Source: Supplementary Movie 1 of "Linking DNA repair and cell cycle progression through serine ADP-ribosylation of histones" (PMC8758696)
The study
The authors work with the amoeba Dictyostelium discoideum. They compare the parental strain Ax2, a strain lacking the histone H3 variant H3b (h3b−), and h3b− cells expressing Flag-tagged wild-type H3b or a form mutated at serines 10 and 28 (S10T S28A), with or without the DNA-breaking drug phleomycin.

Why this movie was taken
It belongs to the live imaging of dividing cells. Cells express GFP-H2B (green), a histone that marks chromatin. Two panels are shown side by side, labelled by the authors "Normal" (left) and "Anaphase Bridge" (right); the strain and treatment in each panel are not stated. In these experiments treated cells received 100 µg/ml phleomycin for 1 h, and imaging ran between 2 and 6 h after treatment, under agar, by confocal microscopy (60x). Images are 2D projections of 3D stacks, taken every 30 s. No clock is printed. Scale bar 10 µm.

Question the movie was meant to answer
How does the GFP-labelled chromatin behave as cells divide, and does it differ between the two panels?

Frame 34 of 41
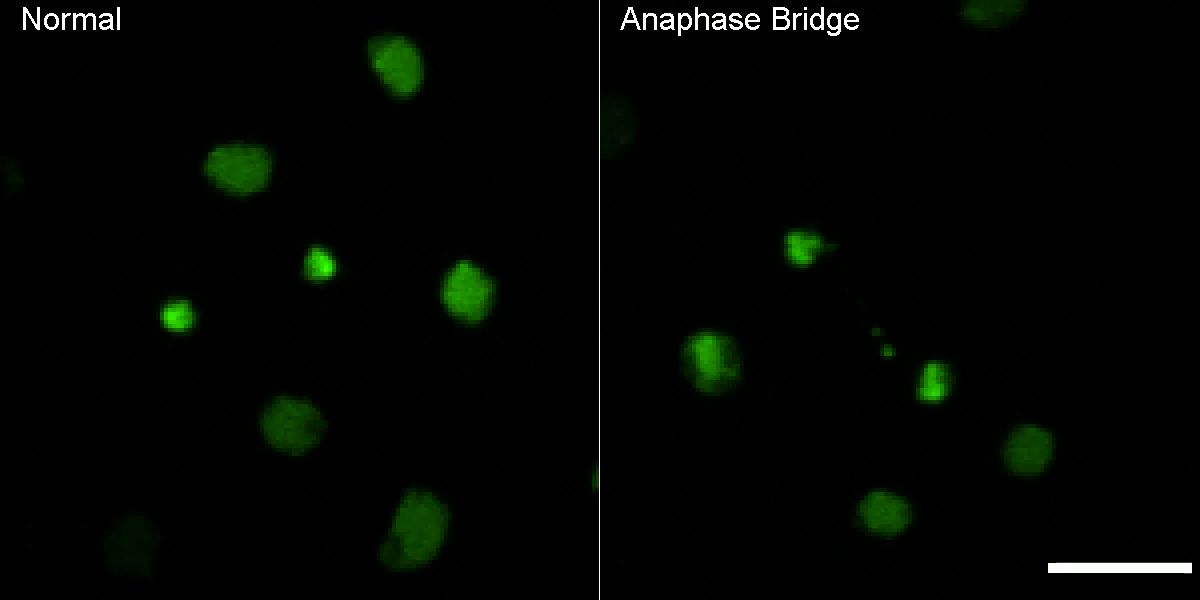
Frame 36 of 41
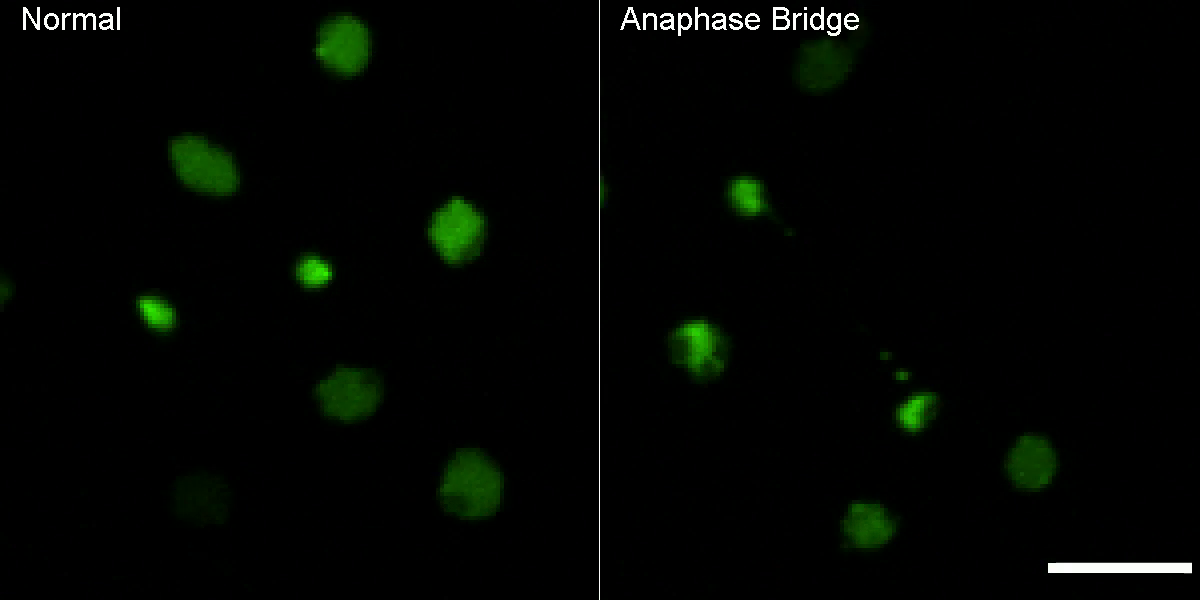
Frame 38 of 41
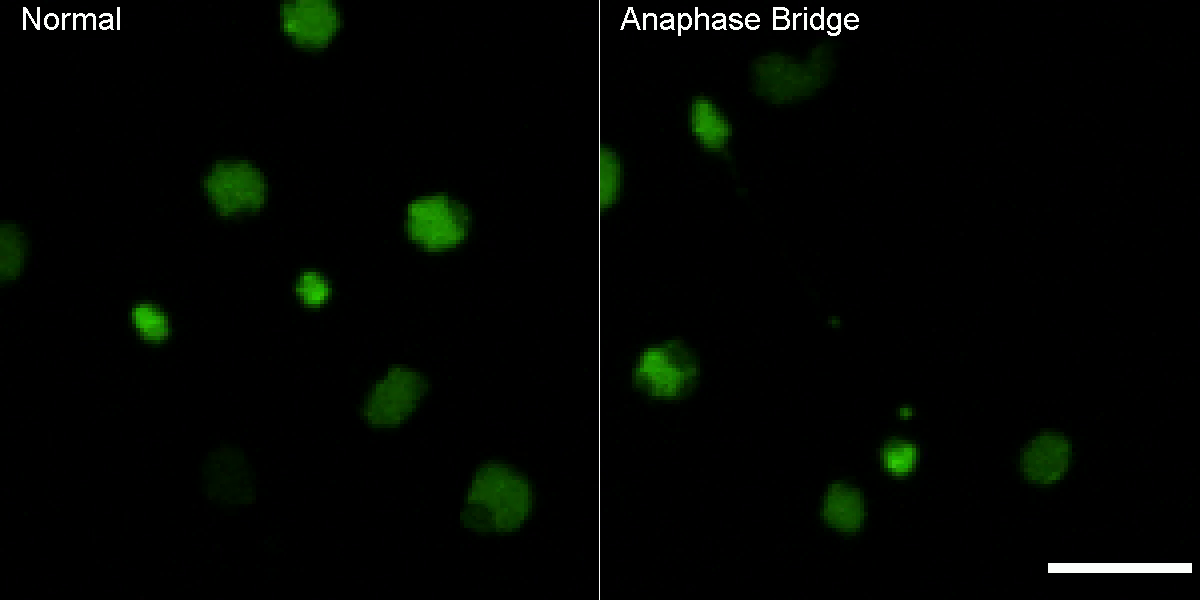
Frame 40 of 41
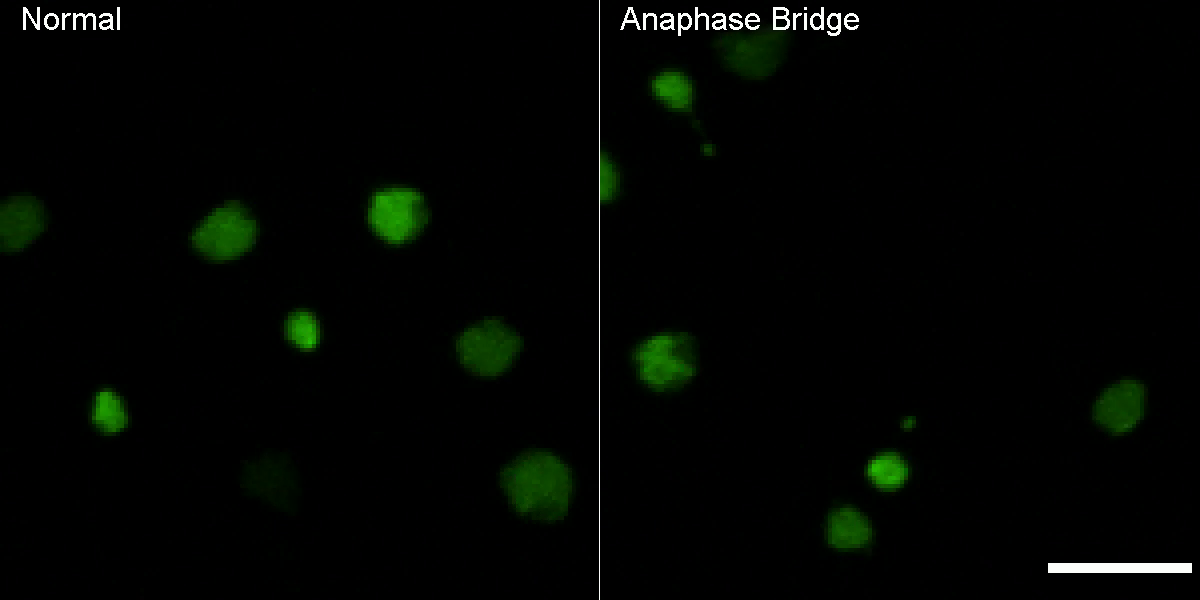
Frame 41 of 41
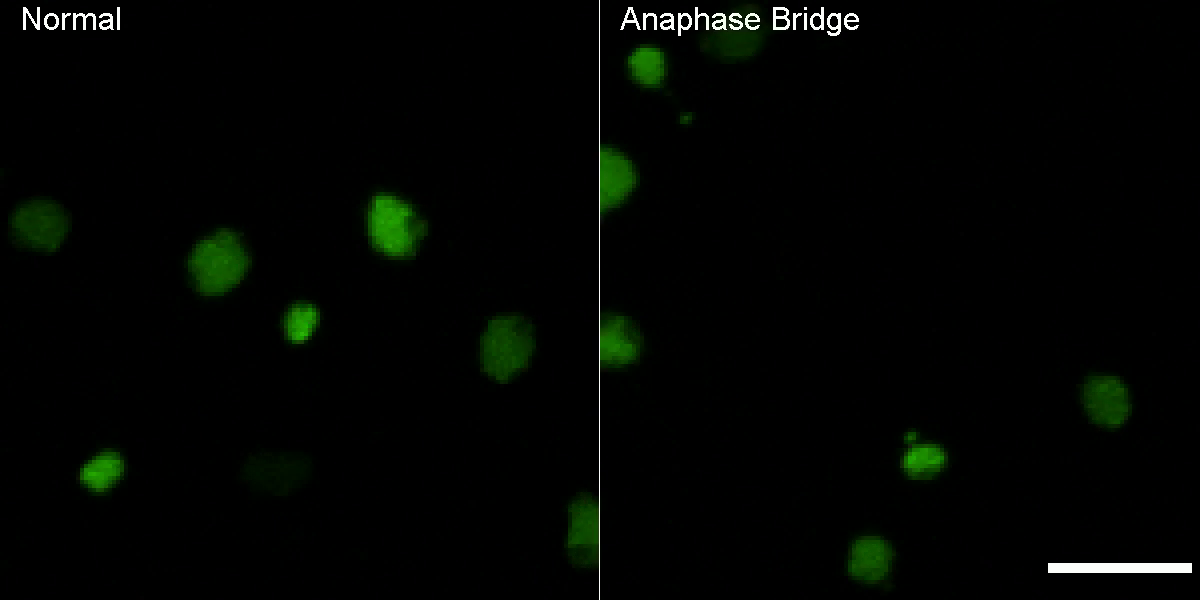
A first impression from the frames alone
A chromatin bead jumps about 12 µm toward its nucleus in one frame, like the recoil of a snapped tether. Seen: from frame 36 to 39 the outer bead lies roughly 14-16 µm behind its sister. At frame 40 nothing remains there and a bead lies about 5 µm from that nucleus. That is at least 24 µm/min, several times the nuclear speeds elsewhere in the movie (about 3-5 µm/min). Inference: a stretched thread was released and the chromatin sprang back, so the bridge was under tension about 7 min after anaphase onset, with the sisters 20-30 µm apart. Unknown: what failed (DNA, the membrane tether between daughters, or an anchor at the division site), and whether this is the same bead. The tail tip could have gathered into a new bead while the old one faded or left the imaged volume.

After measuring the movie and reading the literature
Chromatin bead jumps back toward one daughter nucleus
In one dividing amoeba (1 of 1 bridged division filmed), a chromatin bead trailing about 15 µm behind a daughter nucleus ended up about 5 µm from it one frame (30 seconds) later, as most of the thread between them vanished; whether it sprang back or was pulled in cannot be told.

The tests that would settle the cause could not be run: there is no membrane or DNA marker, no faster imaging, no raw z-stack and no second event. What follows is one event, in the one bridged division filmed.

A dividing Dictyostelium cell stretches a chromatin thread with two beads between its daughter nuclei. From frames 36 to 39 the outer bead trails the upper nucleus by 14-16 µm; at frame 40 a bead lies 4.8 µm away. No frames seem to be missing.

Is it the same bead? Probably. The old site is empty and the new bead lies within 1° of the old bearing. The new bead's signal is close to that of old bead, thread and tail-tip node together (7,386 against about 6,500). The thread is present in 4 of 4 earlier frames and falls from 0.67 to 0.17. Two results count against a clean collapse: that 0.17 is still above chance (p=0.006), which could be a thin remaining strand or a video-coding remnant, and total signal rises 23% at the jump. The rival, a new bead gathered from the tail tip, would have to draw about half of its signal from the nucleus while the old bead vanished by coincidence. I give it about 13%.

The first reader joined break and recoil in one moment. The pixels show visible chromatin parting earlier: the beads move from 1.8 to 5.8, 8.0 and 10.6 µm apart, with no thread detected in 3 of 3 gaps, and the upper tether does not shorten then. Something unlabelled may have held the bead for another 1-1.5 min. A histone-poor strand below detection would serve equally well, so the two-step reading is an inference.

Tension is less secure than the first reader suggested. The jump is larger than any of 274 nuclear steps, but one interphase nucleus covers 10.2 µm in one frame with no tether in sight. My earlier maximum of 6.1 µm came from a search limit and is withdrawn. Rapid cell movement could therefore carry a bead in. The tether also kept a steady length before release. I put passive recoil at about 45% and active retraction of a cell rear or bridge remnant at about 38%.

The source paper counts bridges and shows an earlier still, apparently of this cell; the other figures and supplements opened do not describe the event. The nearest opened paper reports retraction of broken mitotic bridges and their tension in human cells. What remains is one Dictyostelium example with a delayed retraction: a new case of a known kind.

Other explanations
1. Active retraction of the daughter cell's rear, or of a bridge remnant carrying the same bead (about 38%). For: bead towed at constant distance; rapid motion exists here (1 of 274 nuclear steps is 10 µm). Against: nothing decisive, since cell outlines could not be recovered.
2. Tail tip gathered into a new bead while the old one left the stack or faded (about 13%). For: a faint node sat 3.5-5.1 µm from the nucleus in frames 36-39, almost where the new bead appears; the residual line at frame 40 also fits a thread that thinned in place; the nucleus (over 120,000 units) could supply the signal. Against: the node held only 1,210-2,280 units and was not growing; tail plus thread without the old bead was 5.8-8.4 thousand in frames 36-39, against 13.4 and 10.9 after; the old bead was steady for four frames in a z-projection.
3. Splice or dropped frame (under 2%): median nuclear step is normal at 39-40.
4. Unrelated bead arriving (about 2%): none seen in frame 39 that could supply it.

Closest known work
Nearest: PMC8505897 (opened), mitotic bridges in human cells: live imaging shows MDC1 recruitment then retraction of the chromatin fibre; unbroken bridges are under tension that breakage releases; it cites Shimizu 2005 (not opened) for rapid shrinking of the fibre. Same: bridge chromatin retracts toward a daughter. Left as new: one such event in Dictyostelium, with visible chromatin separation 1-1.5 min before the retraction.
PMC7347108 (opened): human interphase bridges stretched and broken by actomyosin; slack segments retract. Hours later in the cycle, GFP-BAF marker.
PMC9730121 (opened; review): laser-cut intercellular bridges recoil; myosin-null Dictyostelium can divide by traction. Not chromatin.
PMC6721605 (opened): Dictyostelium intercellular bridges; no chromatin in the passages read.
PMC2851613 (opened): HeLa H2B-GFP bridges become micronuclei and buds; no recoil in the passages read.
PMC7156592 (opened): agar-overlaid dividing Dictyostelium; no chromatin bridge in the passages read.
PMC12528419 (opened, a check, no recoil passage; abstract: nuclei joined by bridges are under tension). PMC4718638 (abstract only): bridges rarely break in anaphase.
My searches found no chromatin-bridge recoil in Dictyostelium; this covers only openly licensed titles and abstracts.

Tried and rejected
Missing time or splice at 39-40: rejected. Cell outlines from background haze: unusable. Thread between the outer and lower beads in frames 37-39: none detected, but a histone-poor strand cannot be excluded. My first claim that no nucleus exceeds 6.1 µm per frame: withdrawn, an artefact of the search gate. Complete loss of the thread at frame 40: not supported, a weak residual remains. Repeat in Movie 2: no bridge present.

